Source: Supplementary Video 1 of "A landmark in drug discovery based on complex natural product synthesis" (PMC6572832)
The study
The authors make E7130, a compound of the halichondrin class of marine natural products, by total chemical synthesis, and study its effects on tubulin, on cultured cancer cells and fibroblasts, and on tumours in mice. One of the tests is a live-cell assay of microtubule dynamics.

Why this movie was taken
It is the untreated control of that live-cell assay; a companion movie shows cells given E7130. The cells are a human osteosarcoma line, U2OS-EB3-AG, stably expressing EB3, a protein that binds microtubule plus ends, fused to the green fluorescent protein Azami-Green (green). No E7130 was added. Cells were plated on glass-base culture plates and filmed by time-lapse fluorescence microscopy with a 60x oil-immersion objective (KEYENCE BZ-X710). There is a single panel and one colour channel. The file has 73 frames; the frame interval, total duration and scale are not stated, and no clock or scale bar is visible in the first and last frames.

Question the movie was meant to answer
How is the EB3 signal distributed in cells without drug, and how, if at all, does it change over time?

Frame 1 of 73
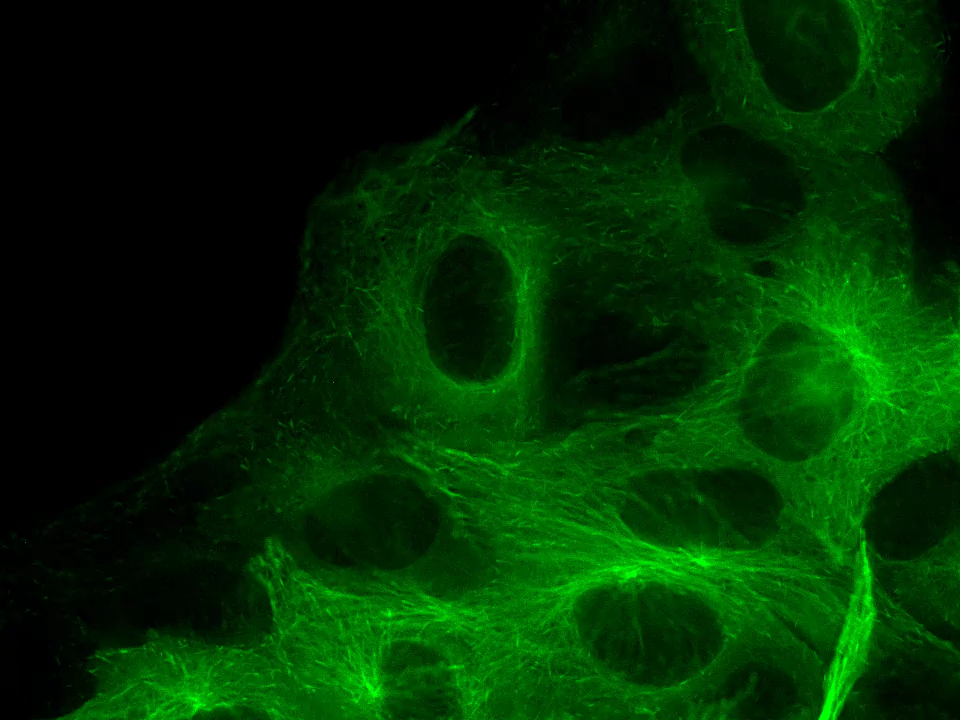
These interphase osteosarcoma cells maintain a microtubule network that constantly rebuilds itself. Each microtubule's minus end is usually anchored near the centrosome, while its plus end adds GTP-tubulin and grows outward. From other work, EB3 binds the young lattice just behind a growing tip, where GTP hydrolysis is incomplete, and leaves as that lattice matures or the cap is lost. An EB3–Azami-Green comet therefore marks a microtubule that is growing, and a halichondrin-class drug, which suppresses plus-end growth, would be expected to erase comets. This untreated culture shows what normal growth looks like.

The network appears intact and active. Short EB3 dashes are scattered through the thin, spread cytoplasm toward the free edge of the cell group, as expected of many separately growing tips. Several cells focus their arrays on bright juxtanuclear spots, probably centrosomes, including two between neighbouring nuclei, with filaments radiating outward. EB3 also traces longer filaments and a dense bundle in one narrow process, probably because overexpressed EB3 binds weakly along the lattice and because tips overlap there. Nuclei largely exclude EB3; the faint streaks across some probably belong to microtubules above or below them. No mitotic spindle is visible. One frame cannot show growth itself; that requires comets to advance.

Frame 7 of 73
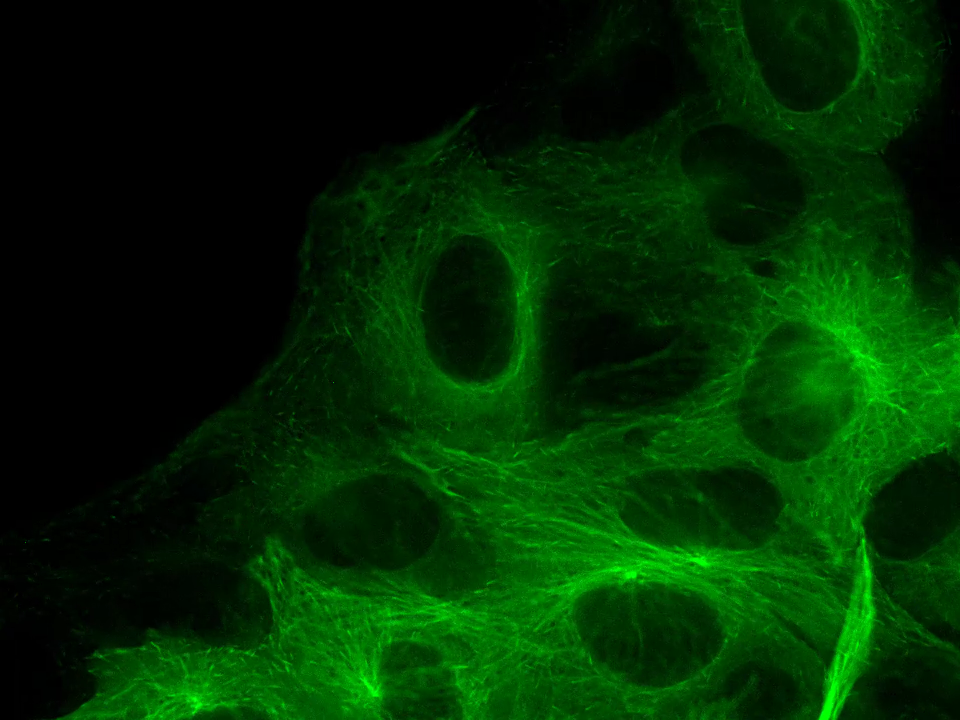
The microtubule plus ends grow outward while the arrays they belong to hold their shape, which is what dynamic instability in undrugged cells should produce. The EB3 dashes do not jump from place to place; many glide along their own long axis, by roughly half to almost two comet lengths over these six steps. In the cell beside the oval nucleus they run away from that cell's juxtanuclear region, and in the bright aster beside a partly cropped nucleus they run away from the focus. That is the direction expected of plus ends growing from anchored minus ends.

The two juxtanuclear foci between neighbouring nuclei, their radiating filaments and the dense bundle in the narrow process stay in place. This supports reading the foci as organizing centres and the longer filaments as persistent lattice weakly decorated by EB3. Dashes near the free edge look slightly fainter and beside the oval nucleus filaments slightly more continuous, but a small focus shift or bleaching could explain that as well as fewer growing ends.

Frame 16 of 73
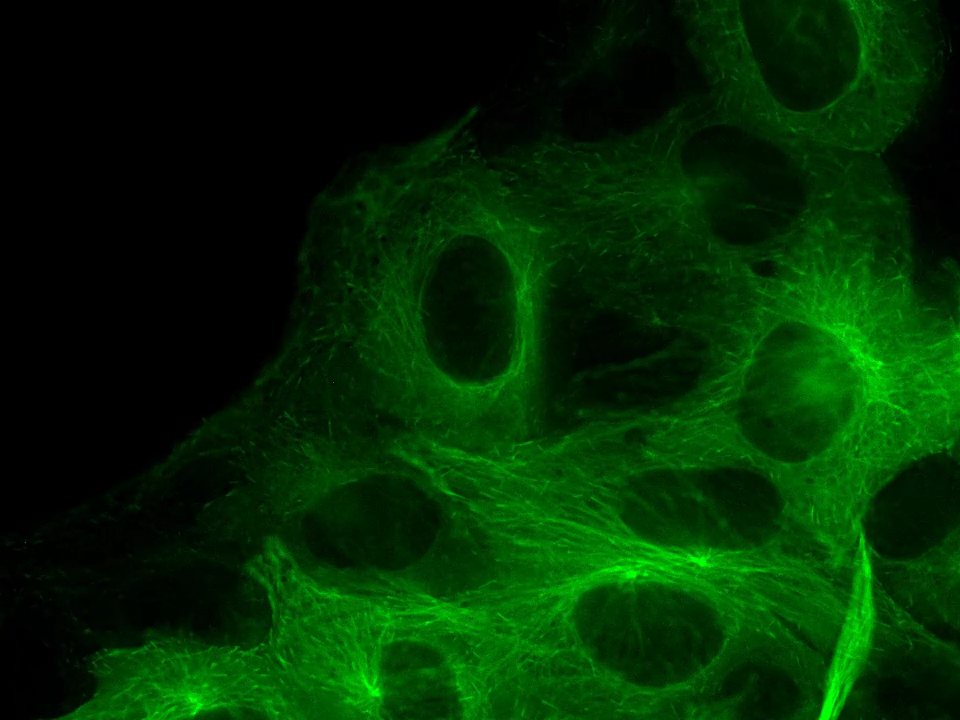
The cells keep their microtubule system near steady state: individual plus ends grow on and are replaced, but growing tips remain plentiful and the arrays keep their layout. EB3 dashes still fill the thin cytoplasm near the free edge and around the oval nucleus in a changed arrangement, which weakens the earlier possibility that growing ends were being lost. The rearrangement is gradual. The dashes that can be followed mostly keep gliding outward, the fastest by two comet lengths or more over these nine steps, while others fade and new ones appear. Short dashes also change in the cytoplasm between the round nucleus and the bright narrow process, so the turnover is not confined to the edge.

Thin filaments crossing the nuclei between the paired foci also vary in position and contrast, probably because microtubules above or below the nuclei grow, shrink or bend, though slight focus changes could contribute. The foci and the dense bundle hold their places. New and rescued growth presumably balances catastrophes; EB3 shows the growth, but a microtubule that loses its cap simply drops out of view, so shrinkage and rescue are not seen.

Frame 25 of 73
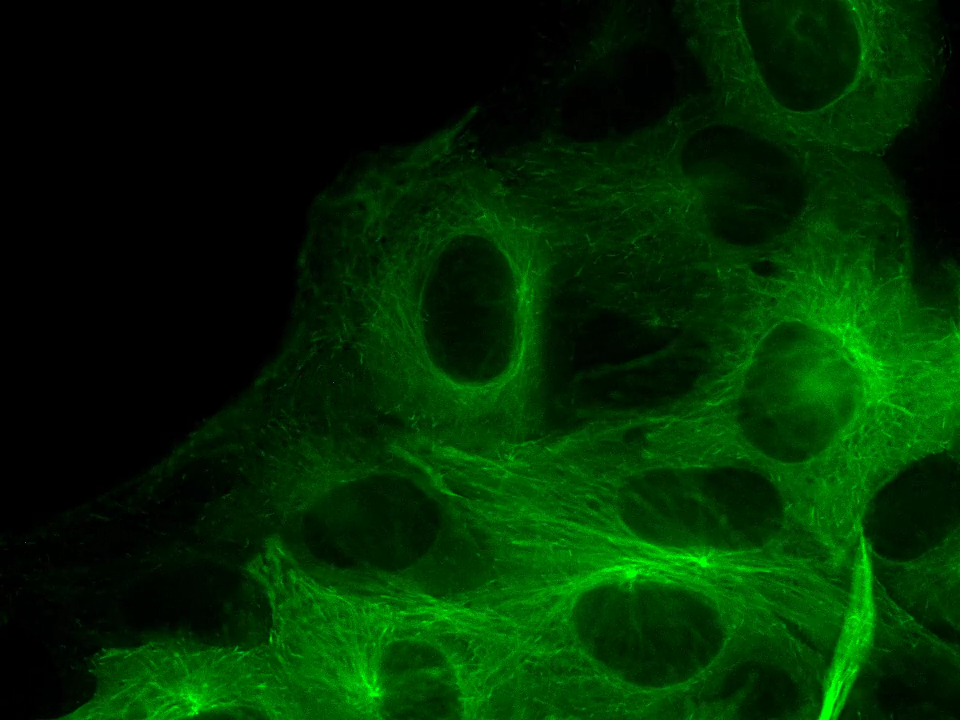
The cells go on extending and renewing their plus ends without remodelling the arrays. EB3 dashes persist near the free edge and between the elongated nucleus and the bright narrow process, but farther along or replaced by others. In other cells, EB proteins exchange at a tip with a half-life of about a fifth to a quarter of a second (PMC4791250), so comets this late in the recording must mark microtubules still growing now.

The paired foci keep their places and radiating filaments, consistent with continued outgrowth from stable organizing centres. Around those crowded foci the direction of comets remains unclear, but in the cell beside the oval nucleus and in the aster beside the partly cropped nucleus nearly all the comets that can be followed move outward. The dim cell beside the round nucleus holds a small focus that stays recognisable, possibly the centrosome of a cell expressing little EB3; its dimness need not mean fewer growing microtubules.

Streaks across the nucleus just below the paired foci are fainter, through microtubule turnover or a slight focus change. Slight dimming near the free edge could be bleaching and is not evidence of growth arrest, because distinct comets remain.

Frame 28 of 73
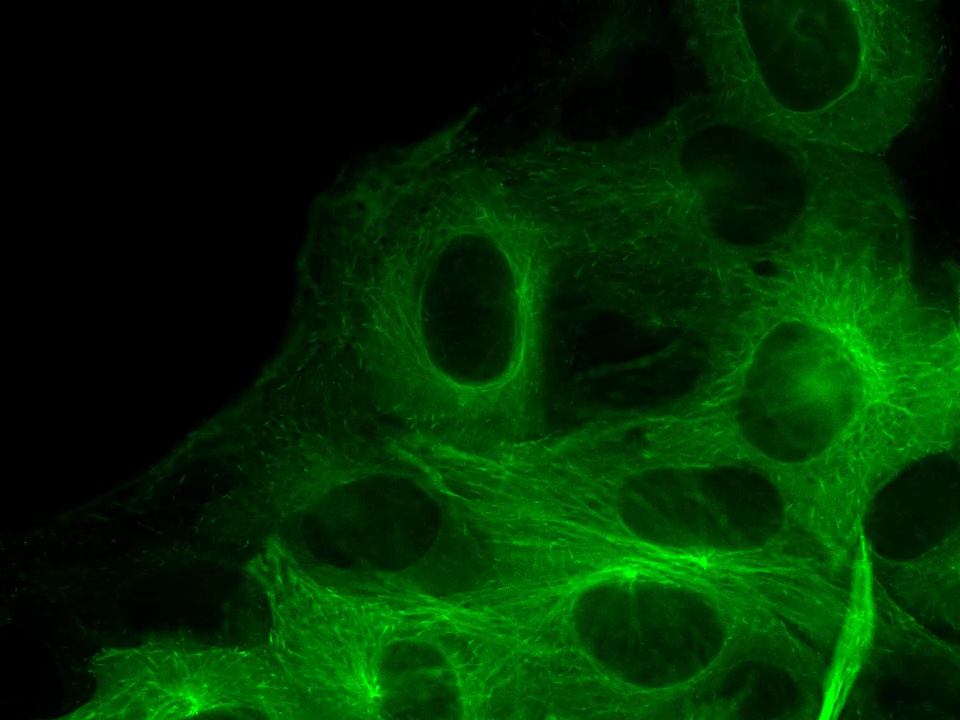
The system shows two timescales here: growing tips advance steadily, while the lattice they extend from hardly changes. Over these three steps most comets are the same ones, carried on by a fraction of their own length, and only the fastest move about one full length; the dash pattern between the elongated nucleus and the narrow process, and above the round nucleus, therefore changes gradually and not all at once. Over the same steps, the long filaments sweeping past the paired foci and the curved strands over the dim cell keep their course. EB3 on those strands is therefore probably mostly weak binding along older microtubules or bundles.

The streak running from the lower of the paired foci across its nucleus is somewhat clearer again. Its earlier fading was therefore not lasting loss, but a slight focus change could explain it as well as regrowth. Comet abundance and array layout show no sharp change, as expected when growth and catastrophe stay balanced without drug.

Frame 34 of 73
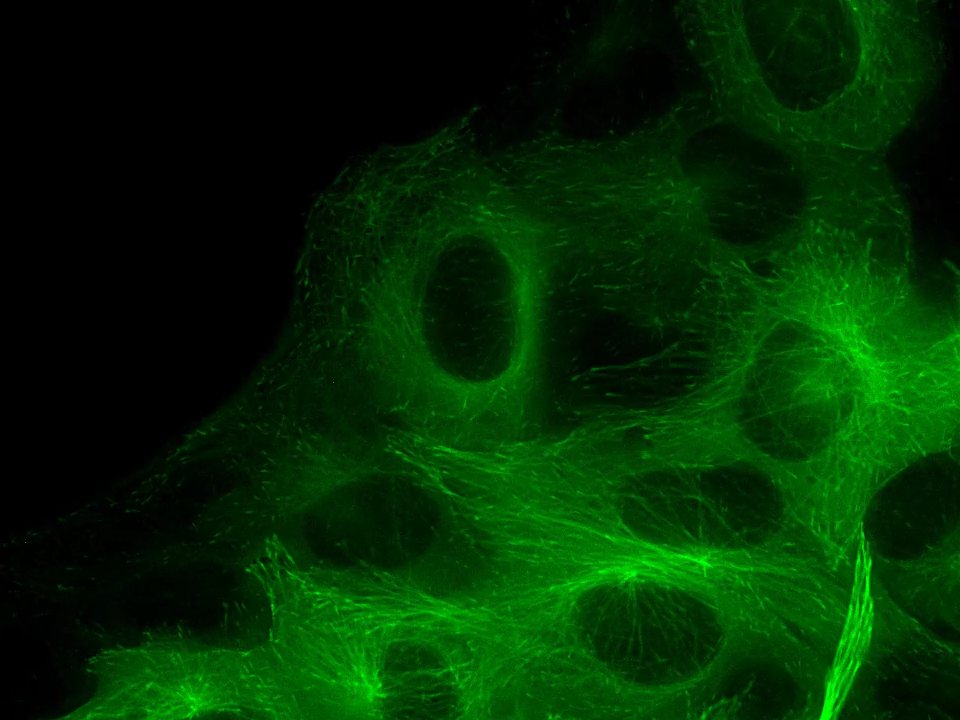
The cells probably keep growing microtubules as before, but the focal plane has moved, most likely toward the cover glass, so a different layer of the same network comes into view. From about frame 31, comets sharpen along the thin free edge and filaments appear across several nuclei at once, while the nuclear rims soften; a burst of growth would not blur the rims. Because thin margins lie against the substrate, the streaks crossing the nuclei are probably microtubules running beneath them, fanning out from the paired foci.

Plentiful comets at the margin show that growing ends reach the periphery, so the earlier edge dimming was at least partly focus. The dense bundle in the narrow process resolves into several separate filaments. In the dim cell, the strands I took for older lattice now appear as more filaments, several with brighter tips facing away from the round nucleus, so at least some probably carry growing ends.

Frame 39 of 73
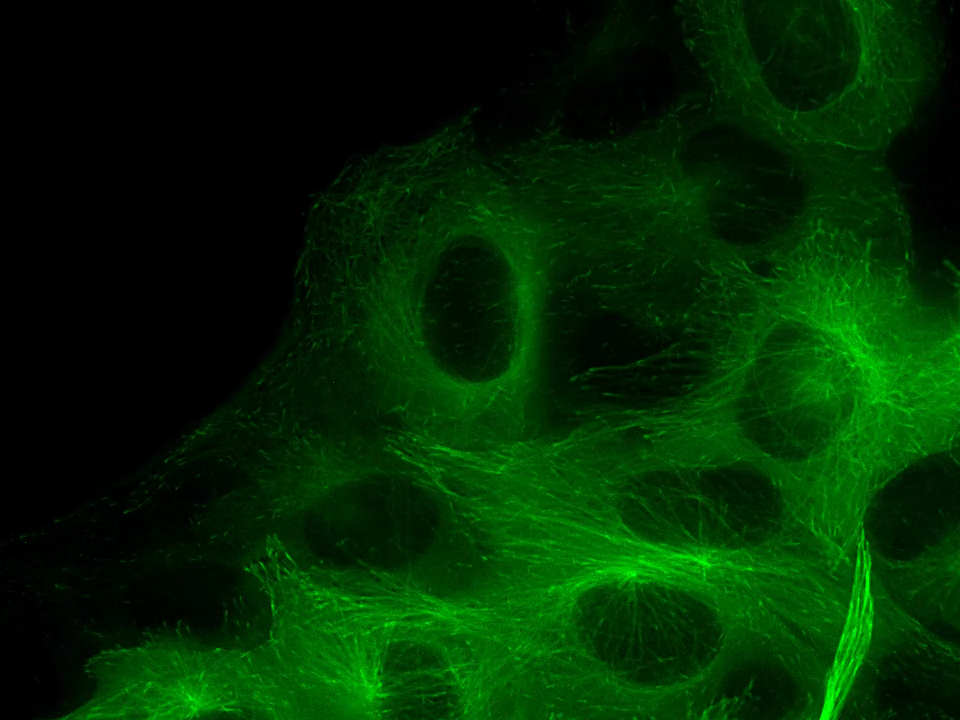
The cells keep extending growing plus ends within a stable array, and the view now stays in about the same layer, so growth is easier to separate from focus change. Short EB3 dashes beneath or above the oval nucleus and along the free edge glide on from frame to frame and remain about as plentiful, consistent with new growth balancing catastrophe. The microtubules fanning across the nucleus below the paired foci keep their radial layout, and nearly all the comets that can be followed there move away from the lower focus, which supports it as an organizing centre.

Over the dim cell, the long upper strand and its outer end move only slightly, while the bright end of a lower strand edges outward by less than half a comet length. The upper end may be paused, or EB3 on persistent, perhaps bundled lattice; the lower one may be growing slowly. The strands run into the array around the round nucleus, so they may belong to that brighter cell, spread beneath its dim neighbour. The filaments in the narrow process also persist, so strong EB3 signal alone does not prove growth.

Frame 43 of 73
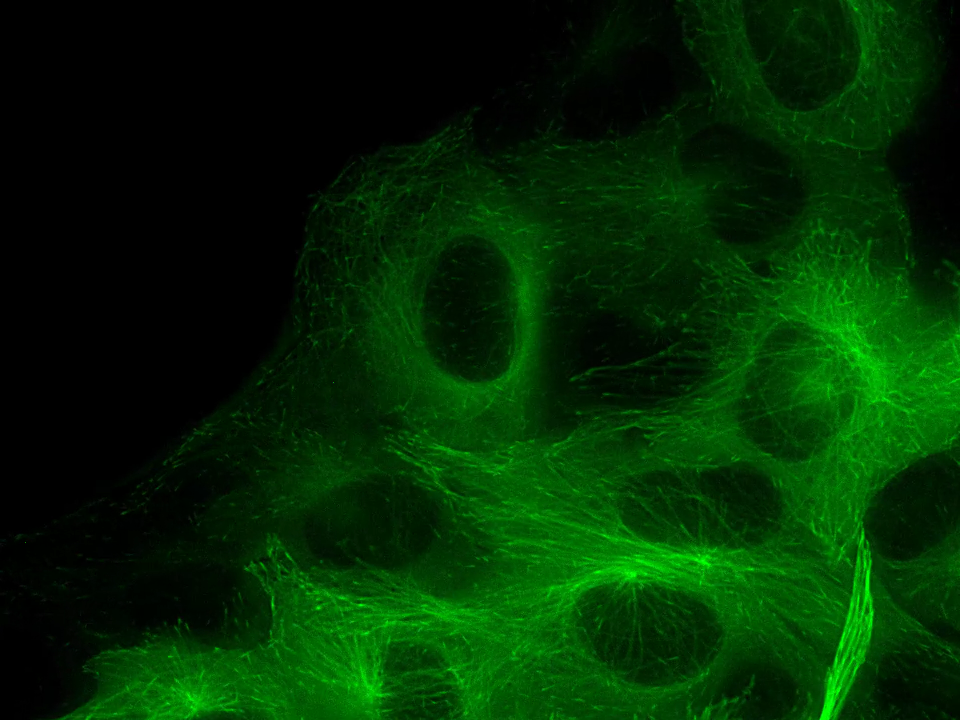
The cells still balance growth against catastrophe, and this interval shows more about where their microtubules end. The array running from the paired foci toward the oval nucleus reaches a ragged front of bright ends, probably near that cell's border. The front stays in place, while most of the comets that can be followed in the array behind it move toward it. That is what would be expected if new plus ends keep arriving and then stall or undergo catastrophe at the boundary, although few single ends can be followed right up to it.

Over the dim cell, the outermost strand end and the lower strand's bright end advance by almost nothing in these four steps, even as small dashes around them move. This leaves a paused end, very slow growth or EB3 on persistent lattice all possible there. The fan across the nucleus below the paired foci keeps its radial lines while bright spots move along them, consistent with comets passing beside older microtubules. Comets along the free edge remain plentiful, with no loss.

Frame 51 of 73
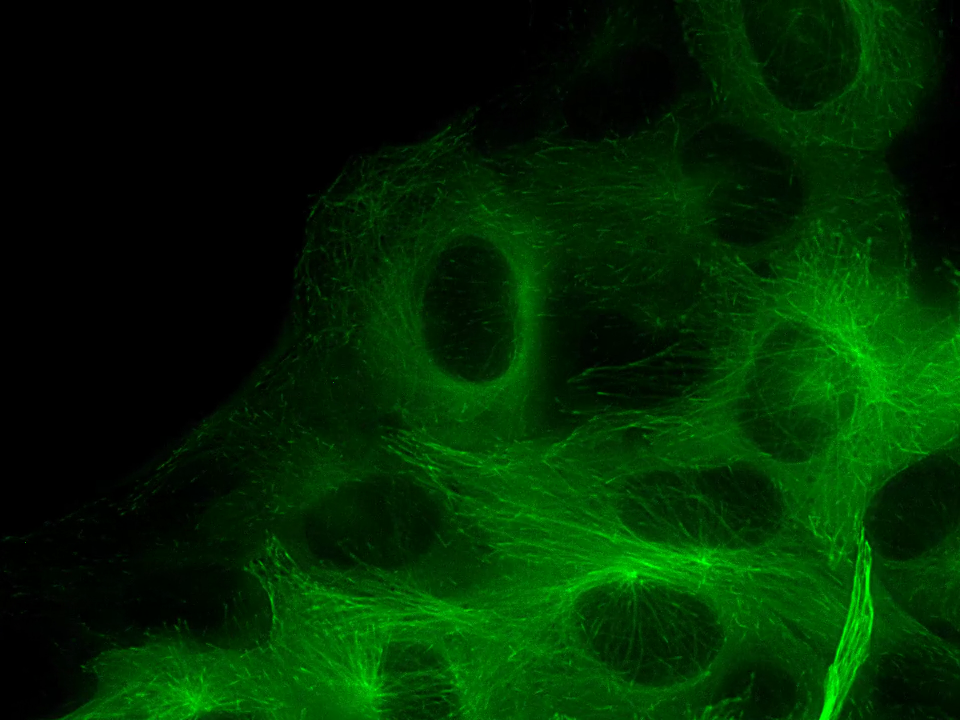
The cells remain near steady state: plus ends keep advancing within arrays whose organisation holds. Toward the ragged front between the paired foci and the oval nucleus, most comets that can be followed move outward from the foci, yet the front itself neither advances nor retreats appreciably, so arrivals and losses of growing ends still appear balanced there. Along the free edge many comets run parallel to the margin, as if microtubules reaching it are deflected and keep growing along it. The lower focus keeps its fan across the adjacent nucleus while short bright segments vary along it.

Over the dim cell, the upper strand's outer end creeps outward only slightly, but the bright end of a lower strand moves outward by about one comet length. A bright end that carries its filament forward at about the pace of other comets is probably a growing plus end, though sliding of the filament could look the same. A filament end inside the narrow process also moves toward the tip of the process, faster than most comets. The cytoplasm is slightly dimmer near the free edge, but comets persist there, so bleaching is a likelier explanation than growth arrest.

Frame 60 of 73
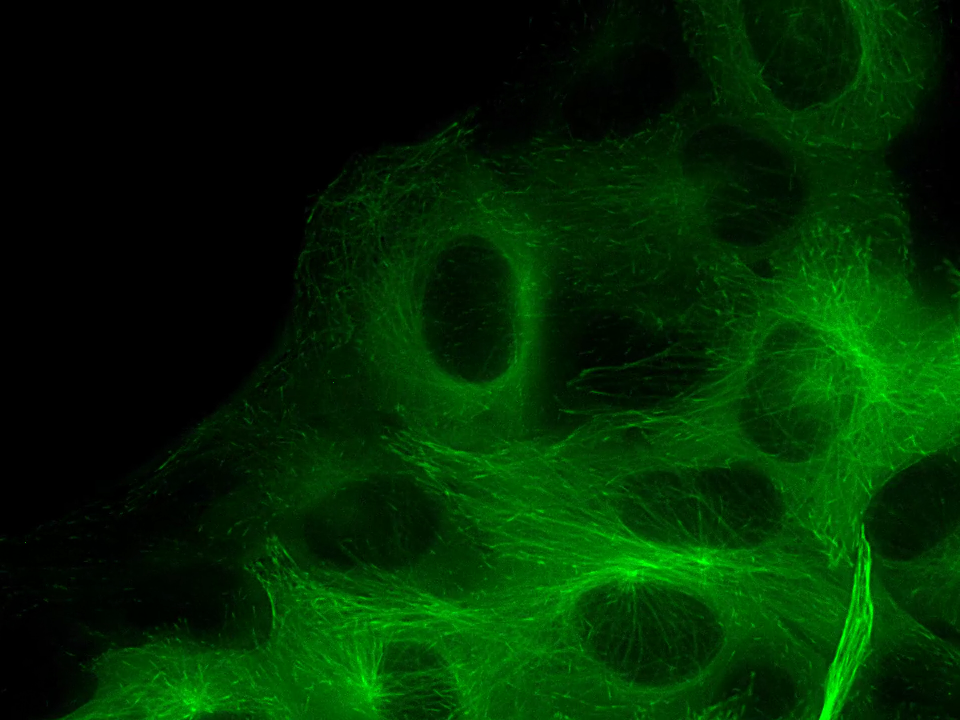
The cells stay near steady state, still extending plus ends without reorganising the arrays that carry them. Short EB3 dashes around the strands over the dim cell and across the elongated nucleus above the paired foci keep moving, and the foci, their radiating filaments and the ragged front near the oval nucleus keep their places. In the array leading to that front most comets that can be followed again move outward.

The array running down from the round nucleus toward the narrow process also stops in a small cluster of bright, partly hooked ends beside that process. Bright segments drift down into the cluster and slow there, so microtubules probably stall, bend or undergo catastrophe at a cell border there too. Inside the process, one filament end continues toward the tip, and the end of an outer filament bends over to meet the filament at the tip, through growth, bending or sliding.

Over the dim cell, the upper strand's outer end hardly advances, but the lower strand's bright end gains more than another comet length. Its continued advance supports sustained growth there, although sliding is not excluded.

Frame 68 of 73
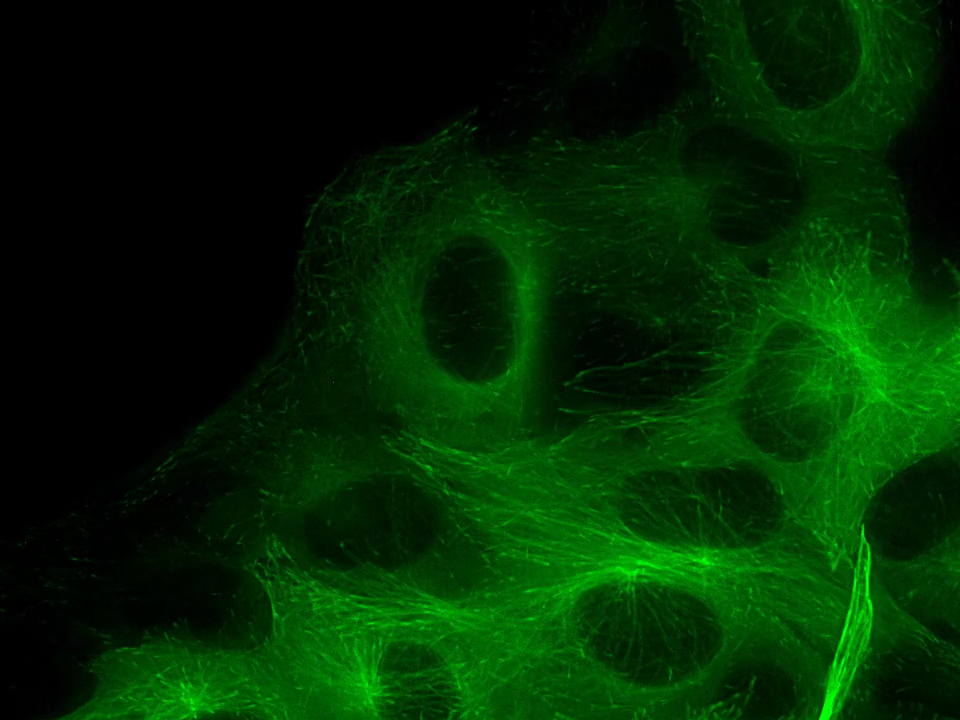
The cells are still near steady state late in the recording: plus ends keep advancing and being replaced while every organising centre holds its array. EB3 dashes over the oval nucleus, along the free edge and near the ragged front glide on, some by more than two comet lengths over these eight steps, with no clear loss in number. The paired foci and the asters in neighbouring cells keep their radial filaments, and comets in the aster beside the partly cropped nucleus still run outward, so continued growth is probably renewing these arrays rather than reshaping them.

Over the dim cell, the upper strand's outer end creeps slightly outward, while the lower strand's bright end advances by about one and a half comet lengths and nears the upper one. The nuclei do not shift, so the cells are not simply drifting; sustained growth at that end is the likeliest reading, with filament sliding as the alternative. In the narrow process the filaments now form a clear loop below the tip, with a gap between them, probably through growth and bending.

Diffuse cytoplasmic EB3 is a little dimmer while comets remain distinct. Bleaching explains that better than growth arrest, which should remove comets first.

